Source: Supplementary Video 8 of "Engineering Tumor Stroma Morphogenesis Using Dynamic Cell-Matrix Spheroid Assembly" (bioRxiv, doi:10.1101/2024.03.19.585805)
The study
The authors culture colorectal cancer cell lines (mouse MC38 and CT26, human HT-29) in ultra-low attachment wells, either alone or with small amounts of extracellular matrix (ECM) material: decellularized porcine small intestine submucosa, Type I Collagen or Matrigel. They compare the cultures.

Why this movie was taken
It is one of a set of live time-lapse movies comparing cell lines and ECM additions. It shows CT26 mouse colorectal cancer cells with Matrigel, a basement membrane ECM rich in laminin, added at low concentration to the medium. The cells were seeded as a single-cell suspension (about 2,500 per well) in a round-bottom 96-well plate. One panel, grayscale transmitted light, no fluorescent marker, 10x objective, 37°C and 5% CO2. Imaging began within 5 minutes of plating, with an image every 15 min and short pauses for feeding. The file name says day 0 to 3, but 192 frames at 15 min would be 48 h, so the exact end time is unsure. No clock or scale bar is visible in the first and last frames.

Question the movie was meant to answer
How does the arrangement of CT26 cells in the well change over time when Matrigel is present?

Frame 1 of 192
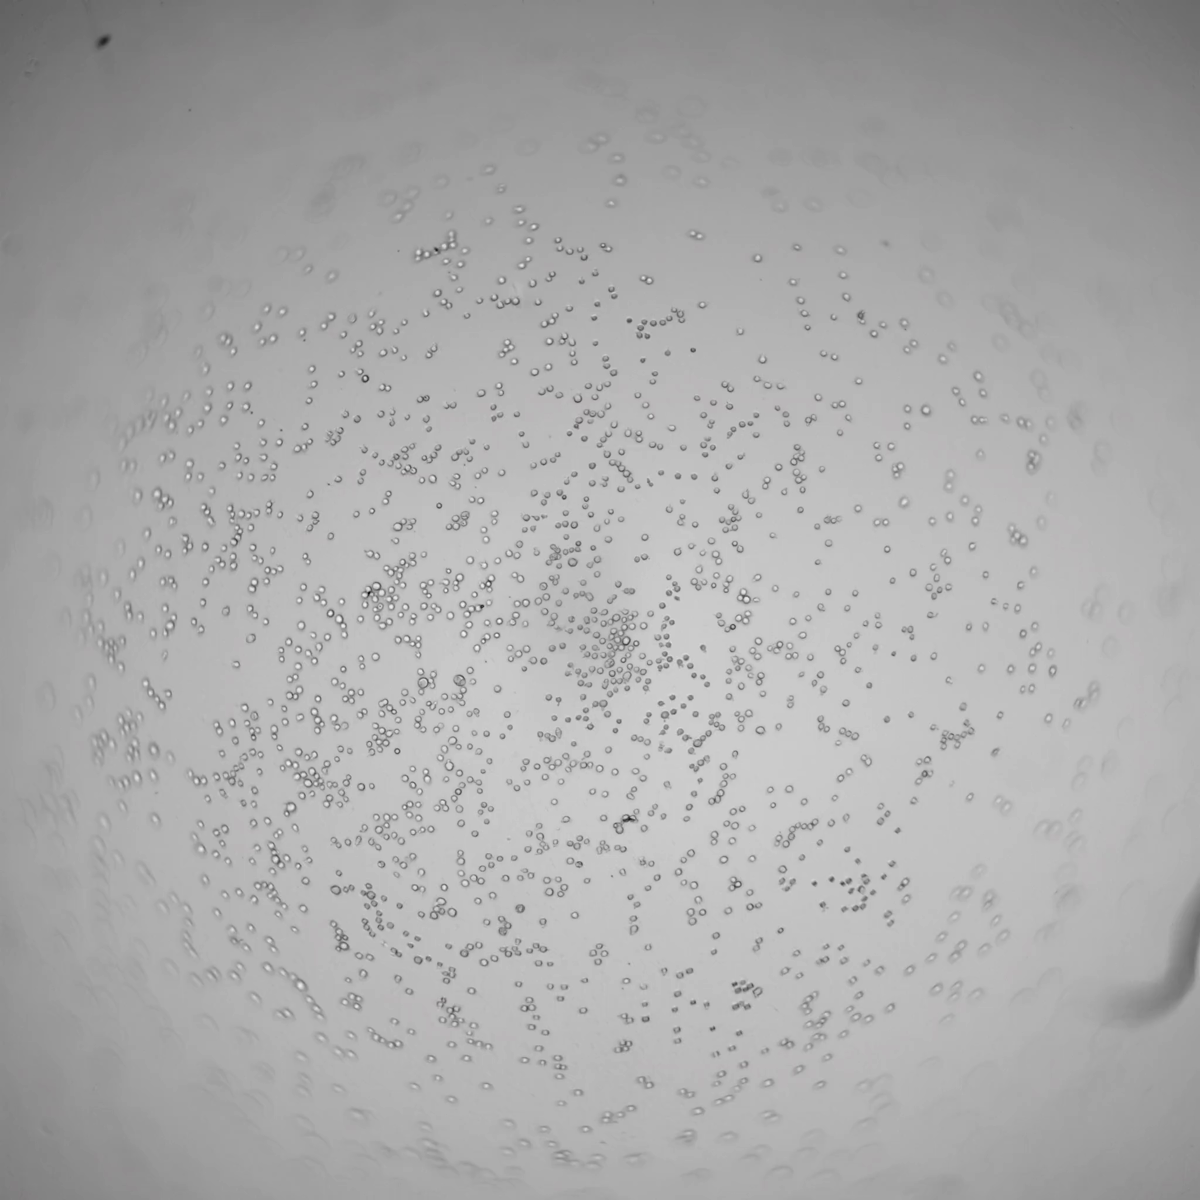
The CT26 cells have just settled as a suspension of separate, rounded colon carcinoma cells, with no tissue organisation yet. The ultra-low attachment surface offers integrins almost nothing to grip, so a cell that would normally spread and crawl stays spherical, and its actomyosin cortex keeps it round. Its available partners are neighbouring cells and the dilute Matrigel, whose laminin and type IV collagen can engage β1 integrins and α6β4. In other spheroid cultures, loose integrin–matrix tethering gathers cells first, then E-cadherin contacts and cortical contraction compact them. CT26 cells lack E-cadherin and are mesenchymal, yet still form near-perfect spheres, so other adhesion molecules must take over that second step [PMC11079191]. Matrix bridging may therefore matter more here than epithelial junctions. The movie tests whether, and how, dispersed cells become multicellular structures with Matrigel present, though judging Matrigel's own contribution needs the matrix-free movie.

At this moment most cells are smooth, round singles, with some pairs and short chains that could be chance contacts from settling or incompletely dissociated cells. They are spread across the bowl, slightly crowded near its lowest point, probably by gravity; those up the curved wall are simply out of focus. No cell has visibly spread or extended protrusions, and the Matrigel itself cannot be seen.

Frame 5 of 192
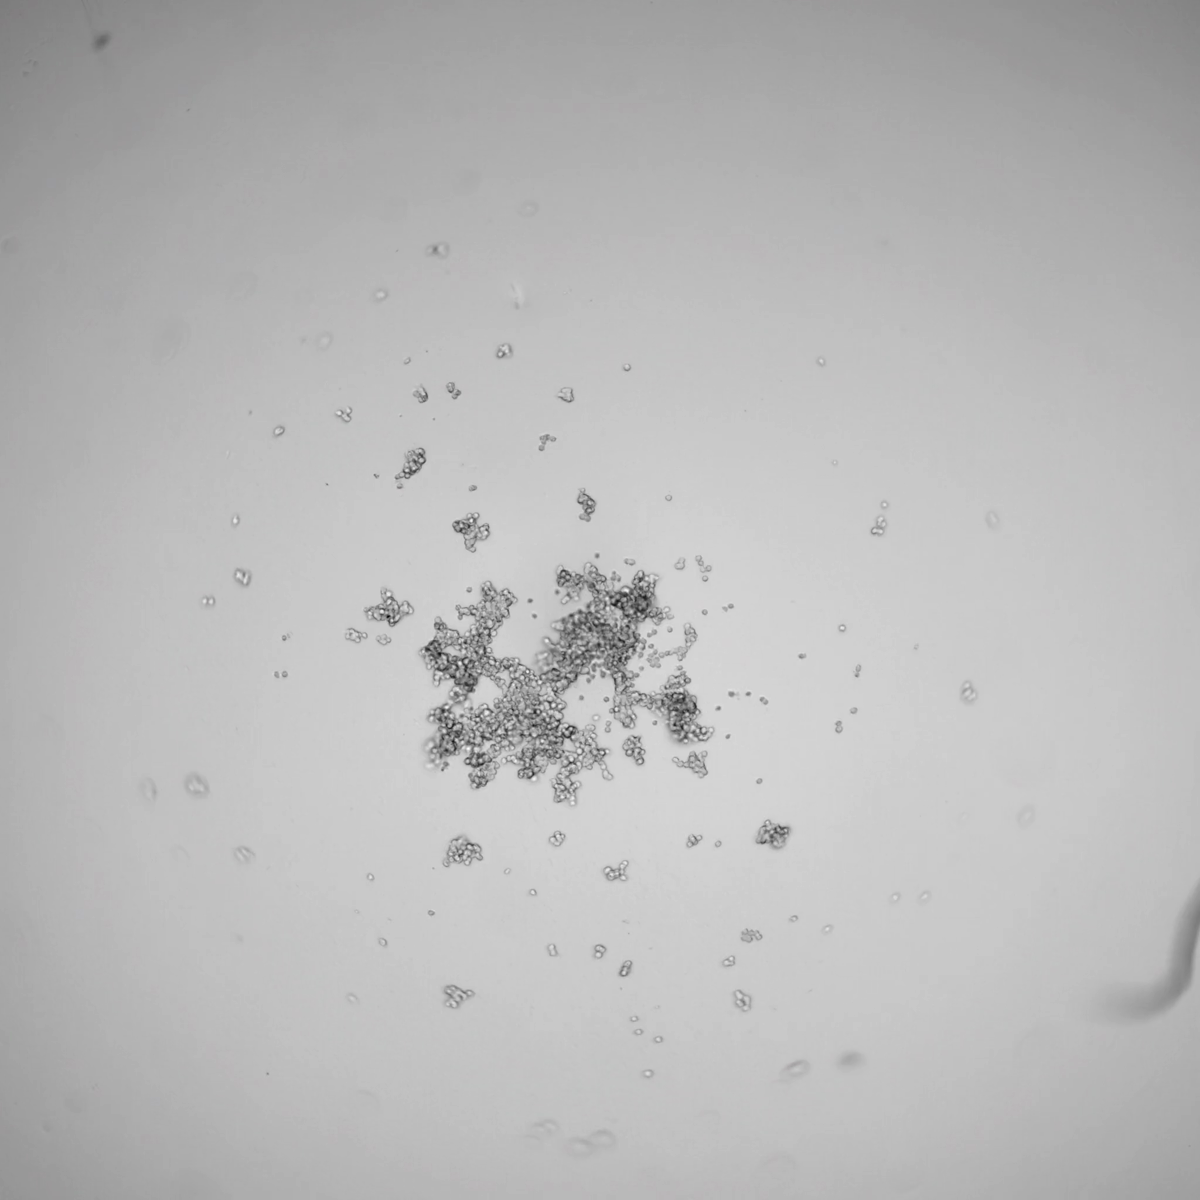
In about an hour, the CT26 cells go from a scattered suspension to a sticky, branched aggregate. Gravity probably does most of the gathering: still-round cells travel hundreds of micrometres toward the well's low point, mostly in the first 30 minutes, far faster than tumour cells crawl. The non-adhesive wall lets them roll or slide, though fluid movement could add to this.

Adhesion then sets the shape. The loose crowd breaks into chains and clumps, which join into a lacy network with gaps, while satellite clusters remain around it. Cells that merely settled would form an even heap, so contacts here probably hold on touching, faster than cells can rearrange. Such rapid bonding suggests receptors already on the surface, such as integrins bridged by laminin or cadherins, but the movie cannot tell which.

Later, the arms shorten and thicken into denser, multilayered masses, perhaps early cortical contraction or continued sliding together. Individual cells remain distinct, so this is aggregation, not yet a compact spheroid.

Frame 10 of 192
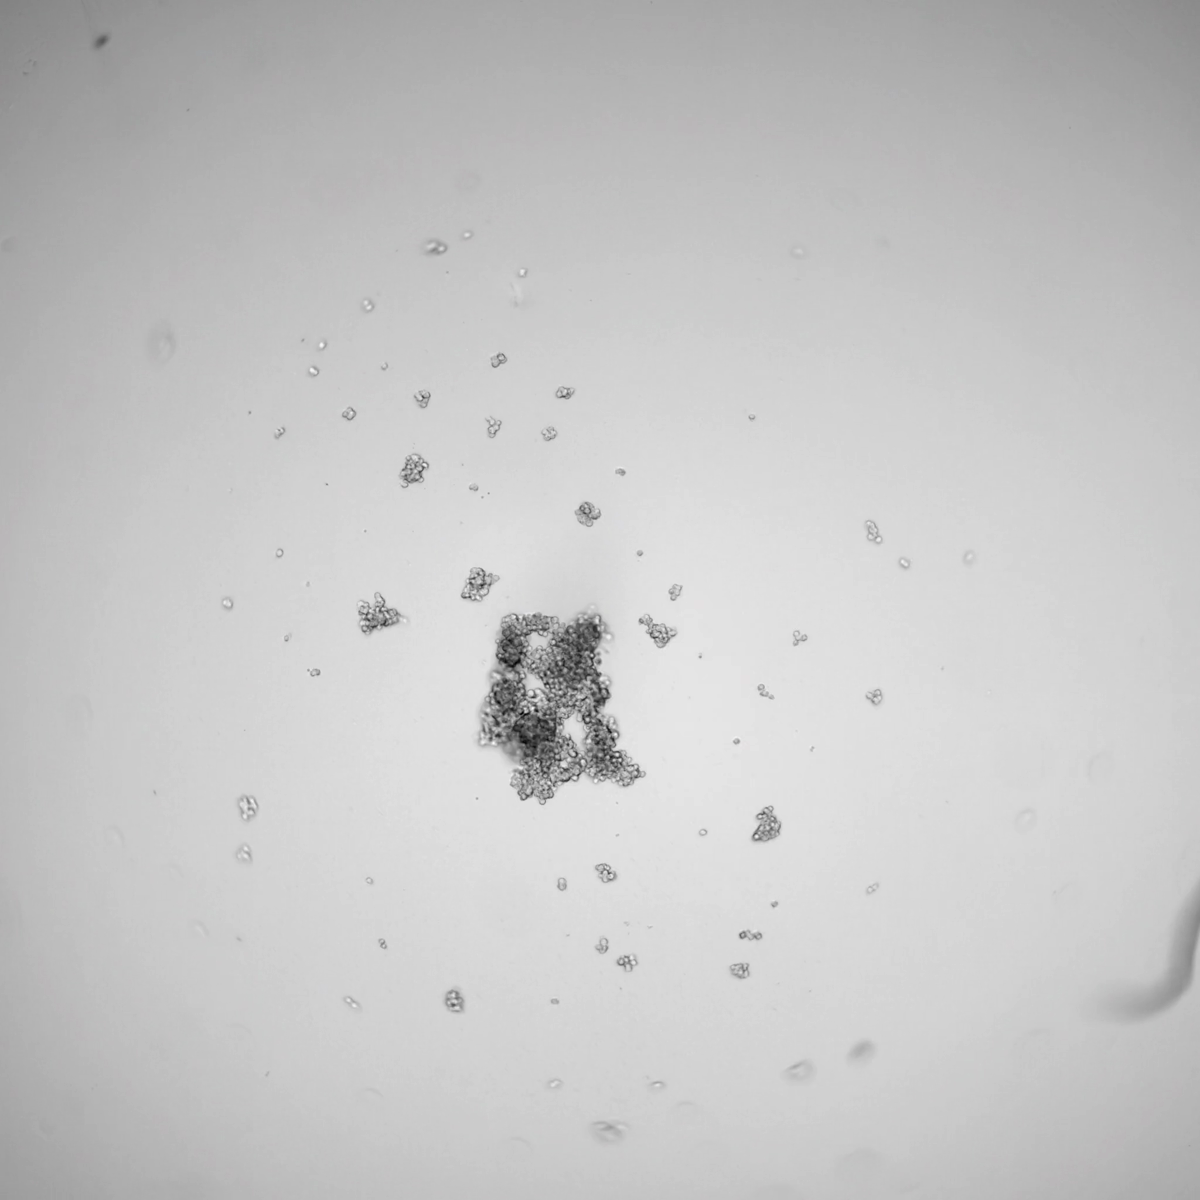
The CT26 aggregate now pulls itself together as one cohesive network. Over about 75 minutes it shrinks to roughly half its projected area, fastest in the first 30 minutes, while its arms fold inward and thicken into darker, multilayered masses. The side arm swings in until its lower part meets the main body, closing off a gap, and a neighbouring satellite cluster joins the lower edge.

Earlier I could not separate contraction from sliding. Many satellites now stay almost in place, yet several become rounder and tighter, which favours local tightening: probably actomyosin tension transmitted through cell–cell or integrin–matrix contacts, plus adhesion enlarging those contacts. Gravity may still help fold the central arms.

The gaps that remain suggest cells hold their neighbours more firmly than they rearrange, so the aggregate does not yet round up like a liquid drop. Cell outlines are still distinct, so compaction is incomplete, and Matrigel's role remains unresolved.

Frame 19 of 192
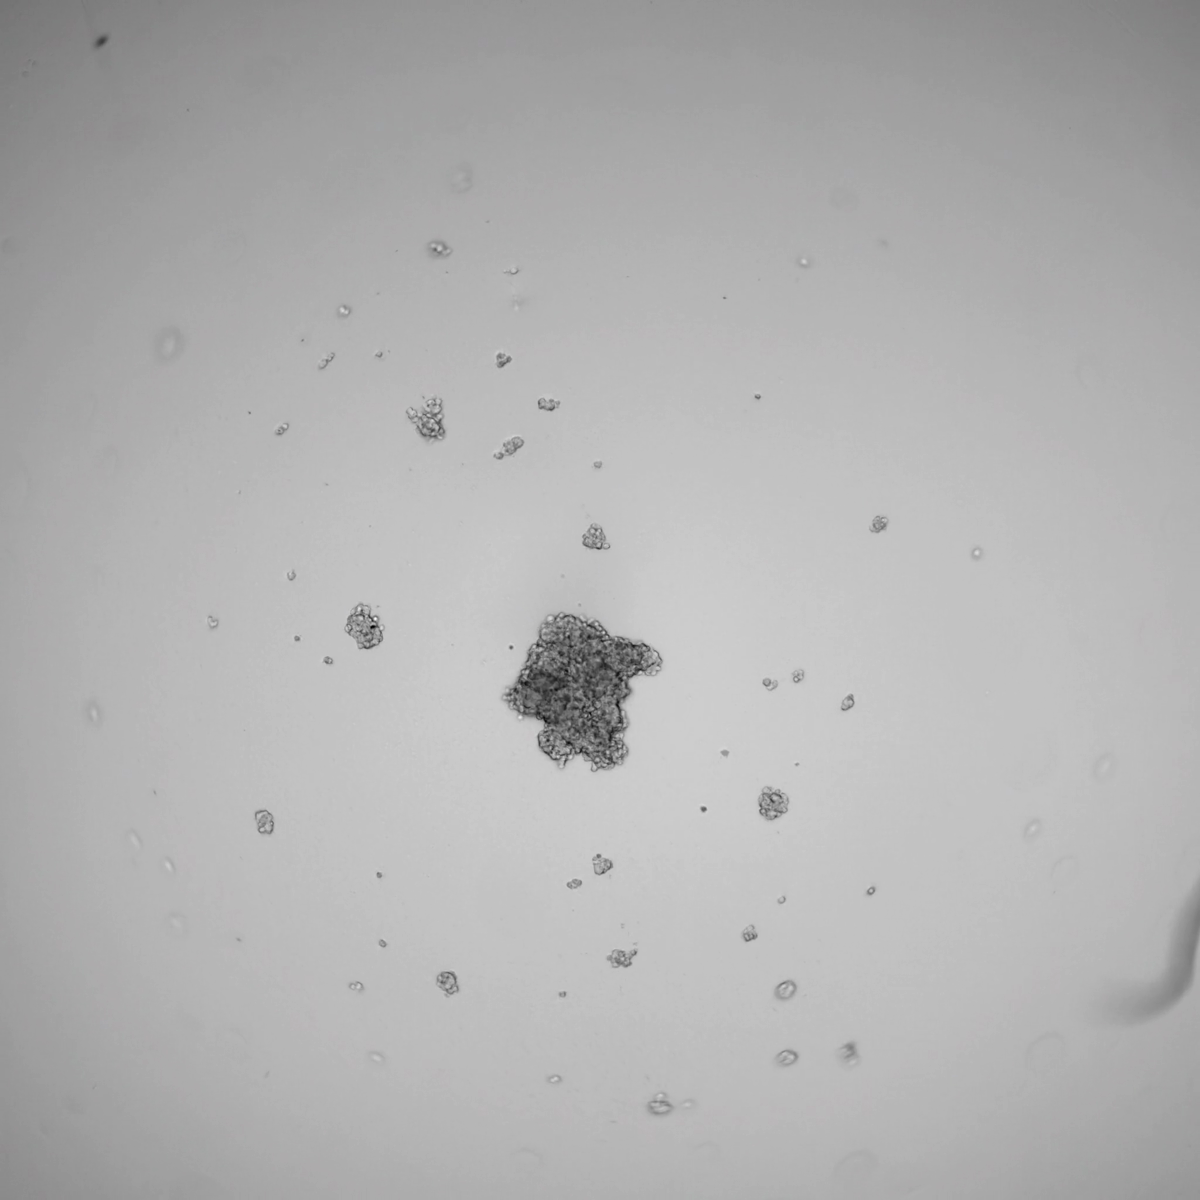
The CT26 network closes its holes and becomes one continuous mass, mostly within the first 75–90 minutes; afterwards the aggregate changes slowly. Its outline contracts even though it takes in two neighbouring satellite clusters, one of which forms the stubby side arm that then shortens. Cells around each hole probably pull inward through actomyosin tension while enlarging their adhesions, so the earlier network now rearranges enough to fill in. The angular outline and arm show that it still resists rounding, and cell borders stay distinct at the rim.

The satellites give a clue to the pulling. One cluster above the main mass moves away from it to merge with a smaller group, and nearby pairs also join. Sliding toward the well's low point does not explain that direction. Short-range traction, through cell protrusions or unseen Matrigel strands, would fit, though fluid drift remains possible. Other satellites tighten while staying separate, so gathering beyond the main mass is now mostly local.

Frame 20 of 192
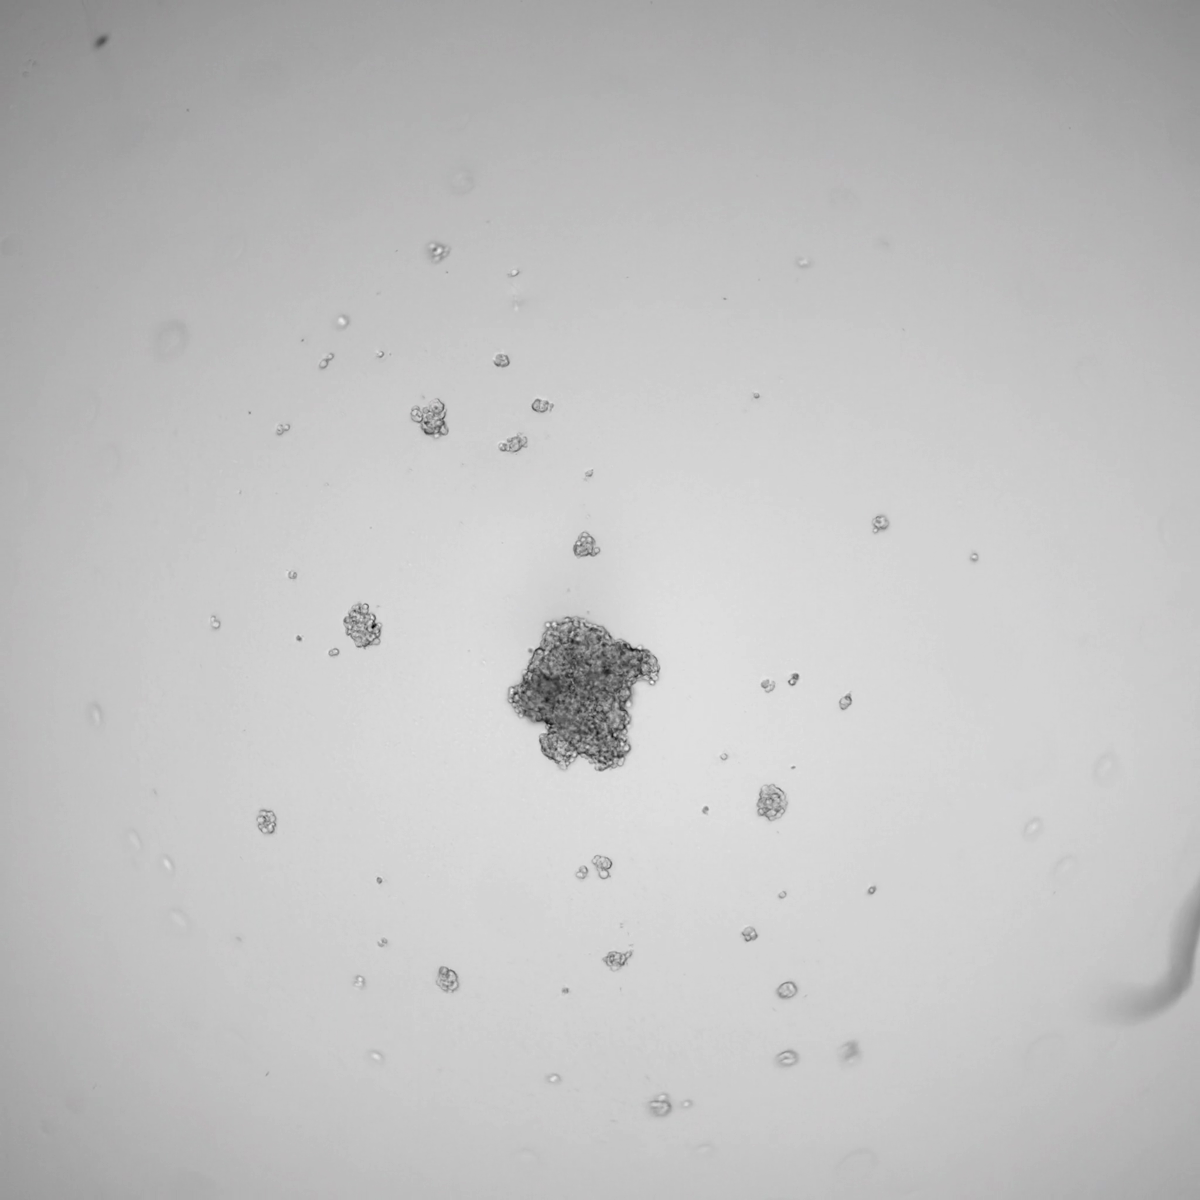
The CT26 aggregate barely changes in these 15 minutes, in keeping with the slow phase that followed hole closure. Its side arm is the exception: the tip hooks downward and the arm broadens as it draws slightly closer to the body. Cells there probably pull on one another through cortical tension and widen their contacts, absorbing the arm little by little. The notch in the lower edge and the angular outline persist, so the rest of the mass still resists rounding.

Among the satellites, a small group below the main mass closes much of the distance to its neighbour without joining it. Above, a cluster and a nearby single cell shift by almost the same amount in the same direction. Such shared movement suggests fluid drift or a common unseen matrix strand, so it weakens the case for cells pulling themselves along. Several satellite cells look rounder and more separate, but a small focus change could do this.

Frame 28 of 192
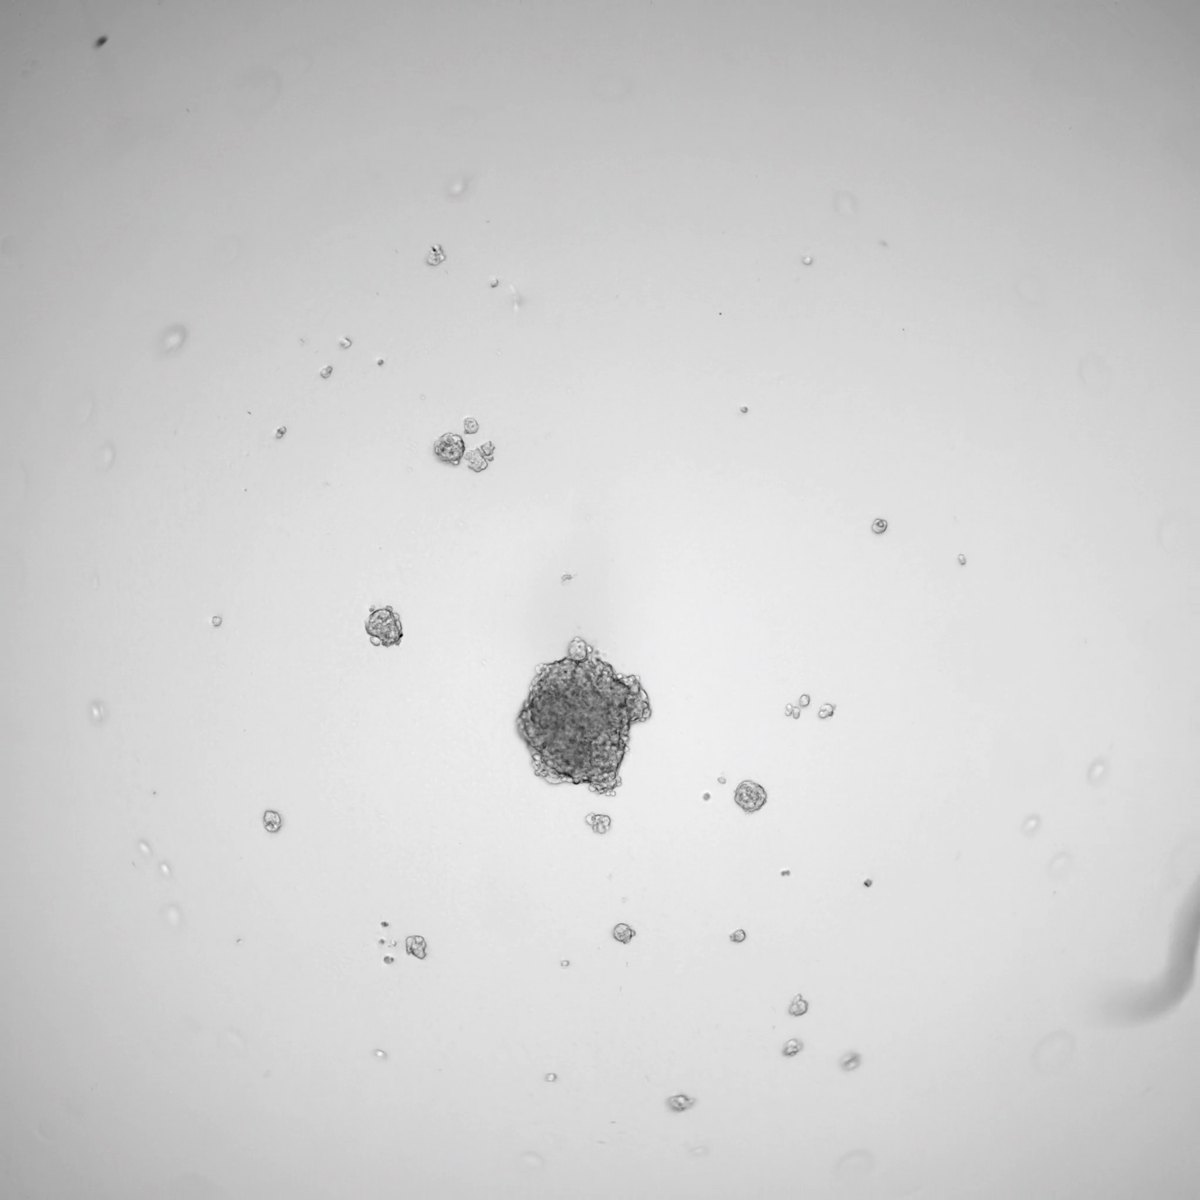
The CT26 mass starts to round up over these two hours. Its lower notch fills within about 45 minutes, and the side arm then shrinks to a rim bulge. Cells probably now exchange neighbours under cortical tension while enlarging their adhesions, so the aggregate flows slowly towards a rounder outline, with loose cells still at its edge. Several satellites smooth in the same way, notably the one beside the lower right flank.

Gathering is not merely local, as I suggested earlier. The cluster above travels down and touches the mass after about 90 minutes, apparently without yet being absorbed, while satellites below, left and right also move inward. Motion from opposite sides rules out uniform drift, leaving sliding down the bowl or pull through unseen matrix. A small body trailing the upper cluster keeps almost constant spacing, which fits a shared strand or local flow. Elsewhere, upper-left clusters converge, and two cells on the right move away from the mass towards a neighbour, so local pulling or drift also acts.

